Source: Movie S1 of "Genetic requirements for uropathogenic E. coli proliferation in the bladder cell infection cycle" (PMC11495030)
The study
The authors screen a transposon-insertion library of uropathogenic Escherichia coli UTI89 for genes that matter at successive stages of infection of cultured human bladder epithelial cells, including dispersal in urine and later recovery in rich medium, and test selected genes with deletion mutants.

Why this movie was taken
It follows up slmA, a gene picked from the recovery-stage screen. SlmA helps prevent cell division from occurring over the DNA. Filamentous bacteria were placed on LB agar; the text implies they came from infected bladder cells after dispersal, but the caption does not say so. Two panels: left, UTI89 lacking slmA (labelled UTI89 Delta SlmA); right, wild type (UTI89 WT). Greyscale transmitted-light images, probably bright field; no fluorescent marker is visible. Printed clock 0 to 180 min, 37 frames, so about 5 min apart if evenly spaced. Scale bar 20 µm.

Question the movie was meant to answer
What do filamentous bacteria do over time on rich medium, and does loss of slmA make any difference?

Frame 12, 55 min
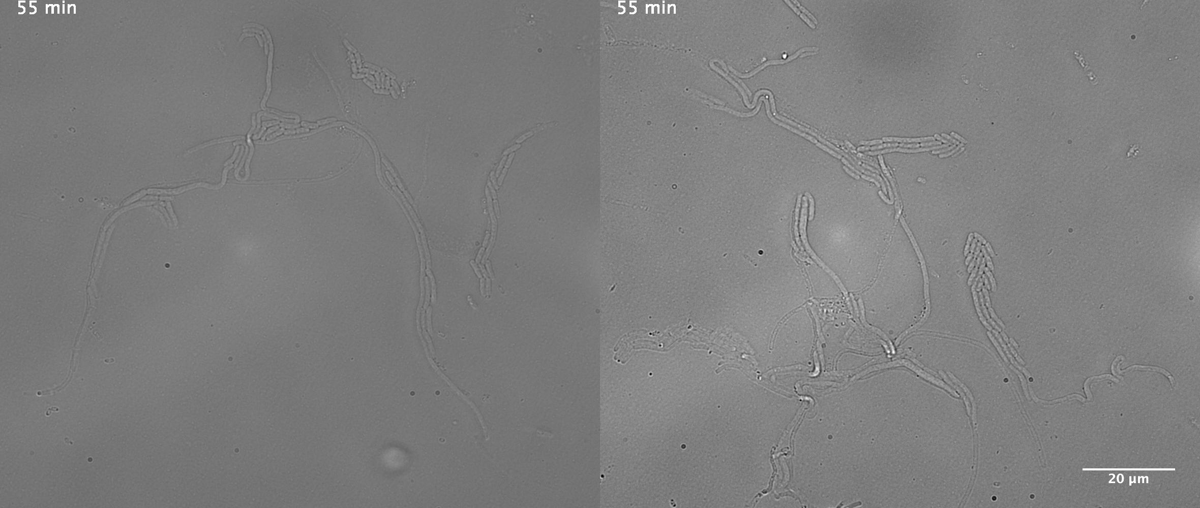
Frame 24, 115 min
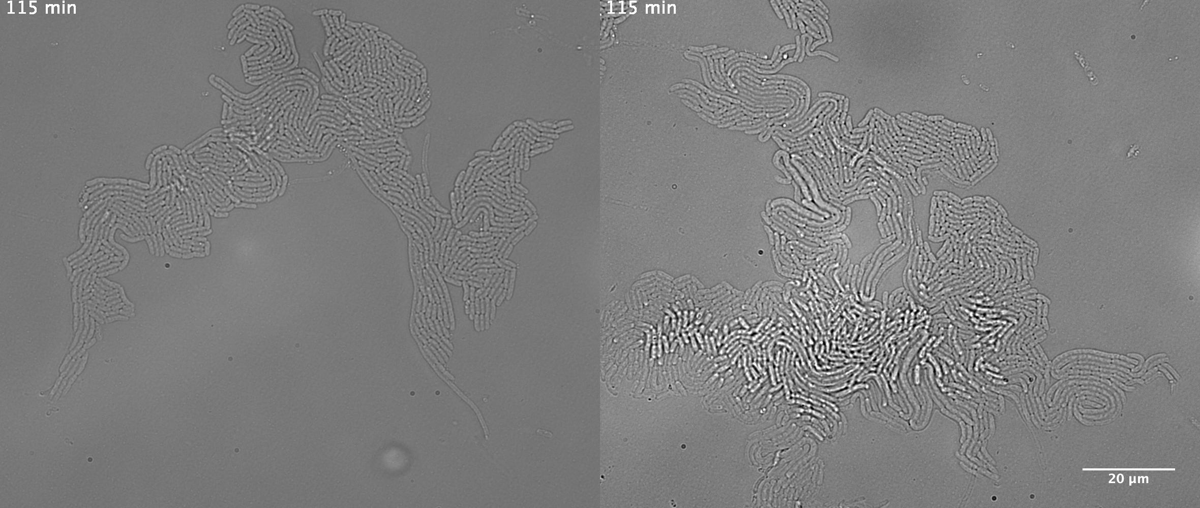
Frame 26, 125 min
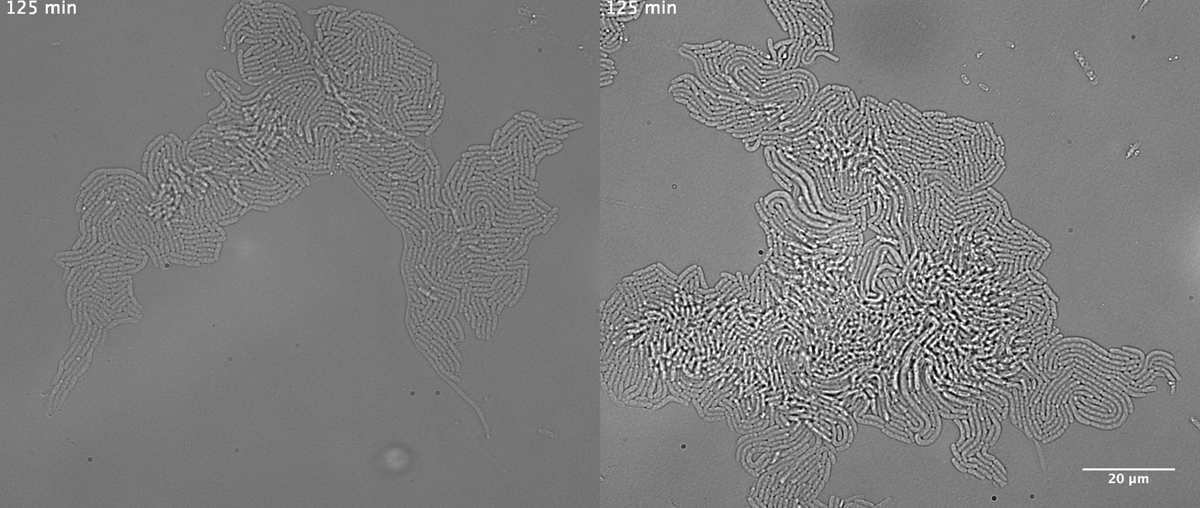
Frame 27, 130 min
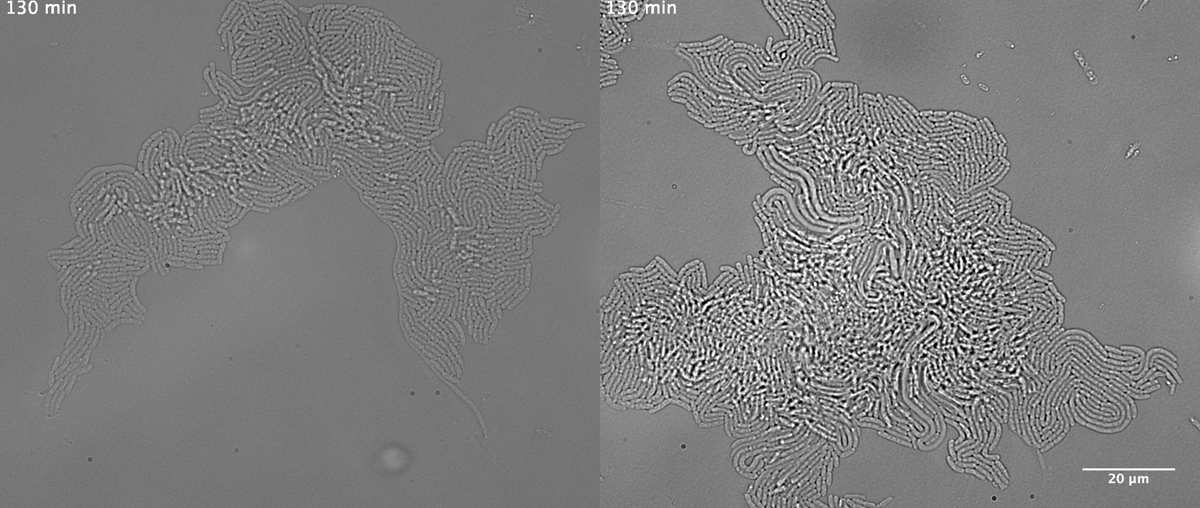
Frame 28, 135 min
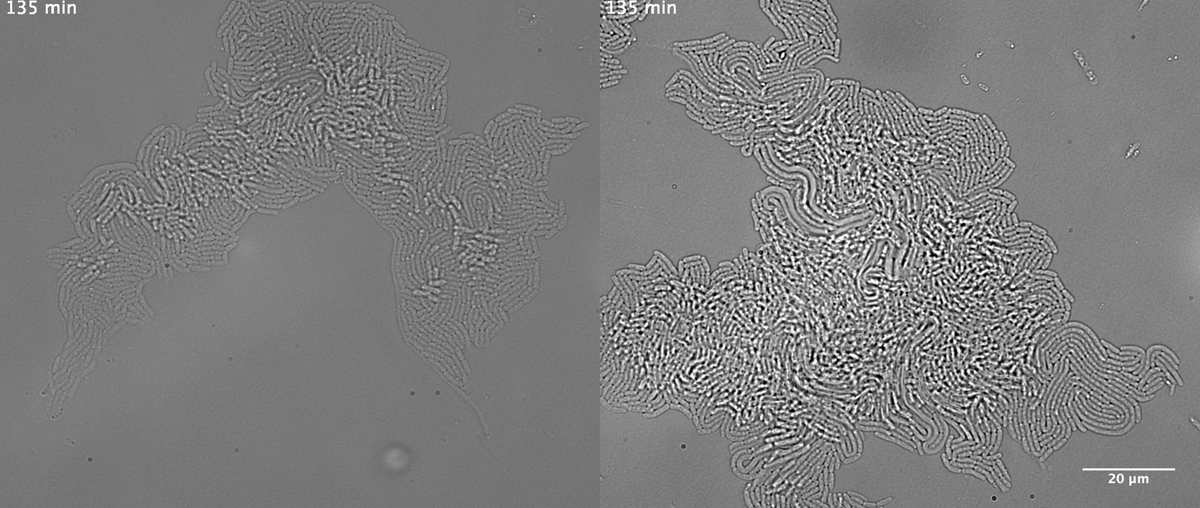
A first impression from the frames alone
A wide wild-type lineage divides with widely spaced septa and does not return to rods while its neighbours do. Seen: these cells reach about 2 µm wide against about 1 µm nearby, cut at about 65-80 and 110-115 min, and leave daughters about 10 µm or longer. Rods touching them on the same medium are about 3-4 µm. A general lack of nutrients or of septation machinery therefore does not explain it. Known: filaments of this strain can give long cells at early divisions that correct over later generations. Inference: excess width may dilute FtsZ or disturb Min patterning, or wall damage or an SOS response may persist in this lineage. SlmA is present here, so its loss is not the cause.

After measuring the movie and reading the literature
A swollen filament end grows without dividing
In one wild-type bacterial filament recovering after bladder-cell infection, one end swelled to about one and a half times normal width and grew as long, rarely divided threads while neighbouring cells became short rods; whether the swelling causes the late division is untested.

What could not be tested comes first. No membrane, FtsZ, DNA or SOS signal exists in this movie and there is no second movie, so the cause is open. The one test available, whether long undivided strands in this field are generally wide, was mixed: two wide strands are long, but at least two long strands measured 1.2-1.4 µm, near normal, with rough traces.

What is seen, in one clear lineage. The paper put infection-derived filaments on LB agar to compare ΔslmA with wild type; this event is in the wild type, so slmA loss is not involved. A filament 1.41 µm wide at 0 min swelled at its free upper end between 25 and 70 min to 2.1-2.2 µm, while adjoining cells measured 1.2-1.36 µm. An automatic map marks the same spot as the strongest outlier: 29-38% of points above 1.8 µm, against 2.5-4.5% elsewhere. A septum crosses the full width at 65-70 min, so it is a single wide cell able to divide. New poles appear next at 105-115 min. In between, the upper daughter grew from 7.7 to 17.2 µm in 20 min. At 125-135 min strands of about 16-33 µm show no clear septum by eye, and smooth strands last to about 165 min among short rods. After that nothing can be read, so failure to return to rods by 180 min is not shown.

What changes the first reading. The width is acquired, not initial. The narrow tail of the same cell separates and makes short rods. The trunk slims to about 1.6-1.75 µm by 135 min yet still looks undivided, which counts against width as the sole cause. A second wide strand exists, 1.85 µm at 80 min, but one later trace read 1.28 µm.

What is inferred. Local widening may delay septation while growth continues. E. coli forced wide in channels behave so (PMC7576201). The main rival is the ordinary, very uneven reversal already described in this strain (PMC9233674), strengthened by the normal-width stragglers. A persistent division block is possible and untested; pad flattening is less likely (PMC4471898).

Print. Source text, supplement text, Fig. S7 and Fig. 7 do not report it. What remains new is one well-measured lineage, swollen trunk against rod-forming tail. Width at 60 min against later septum spacing, over many filaments, would decide it.

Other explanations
1. Ordinary late tail of filament reversal, width coincidental: about 30%. For: time to first division ranges from minutes to over 2 h and early daughters can be abnormally long in UTI89 (PMC9233674); near-normal-width long strands in this field. Against: the target is the strongest width outlier and its narrow tail divides.
2. Persistent division block (SOS/SulA or DamX excess), with width as a side effect: about 20%. For: length persists after slimming. Against: complete septa form, and the tail makes rods. No reporter, untested.
3. Flattening under agarose and coverslip: about 6%. Compression widens E. coli and is reversible (PMC4471898). Against: division rate stays near normal there, and touching neighbours are 1.2-1.36 µm.
4. Focus, overlap or hidden septa: under 5% for the 60-100 min phase, where edges and the 70 min septum are sharp; more open after 125 min, when the dip test was indecisive and the colony crowds.

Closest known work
Nearest: PMC9233674 (opened; keyword passages and one 12,000-character section): UTI89 infection filaments reverting on pads, first division from minutes to over 2 h, sometimes abnormally long early daughters corrected in one or two generations, sparse unstable Z-rings. Same: strain, setting, long daughters, late dividers. Differs: no link of filament width to division timing in the passages read.
PMC7576201 (opened): imposed width slows division at unchanged growth; local necks speed it. Same: width-division link near 2 µm. Differs: microchannels, not infection filaments or spontaneous swelling.
PMC4471898 (opened, passages): compression widens cells, near-normal division rate, shape recovers in 2-4 generations.
PMC4981707 (opened, passages only): DamX and reversible filamentation; no width result in what was returned.
PMC4601790 (abstract only): Min oscillation theory in flattened cells.
Left as new: spontaneous local swelling of one end of a recovering infection filament, with rods from the narrow tail and threads from the wide trunk, seen once clearly.

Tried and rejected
Drift, repeats and scale errors do not explain it. Two overlapping cells rejected by the full-width septum. Straightened-axis width bins were noisy (1.1-2.4 µm along one cell) and used only for length. The axis-dip septum test was indecisive. Origin of the second wide strand is ambiguous at the crossing. The ΔslmA comparison is too sparse. 'All long strands are wide' was tested and not upheld. One measuring run returned nothing and was redone as a check.

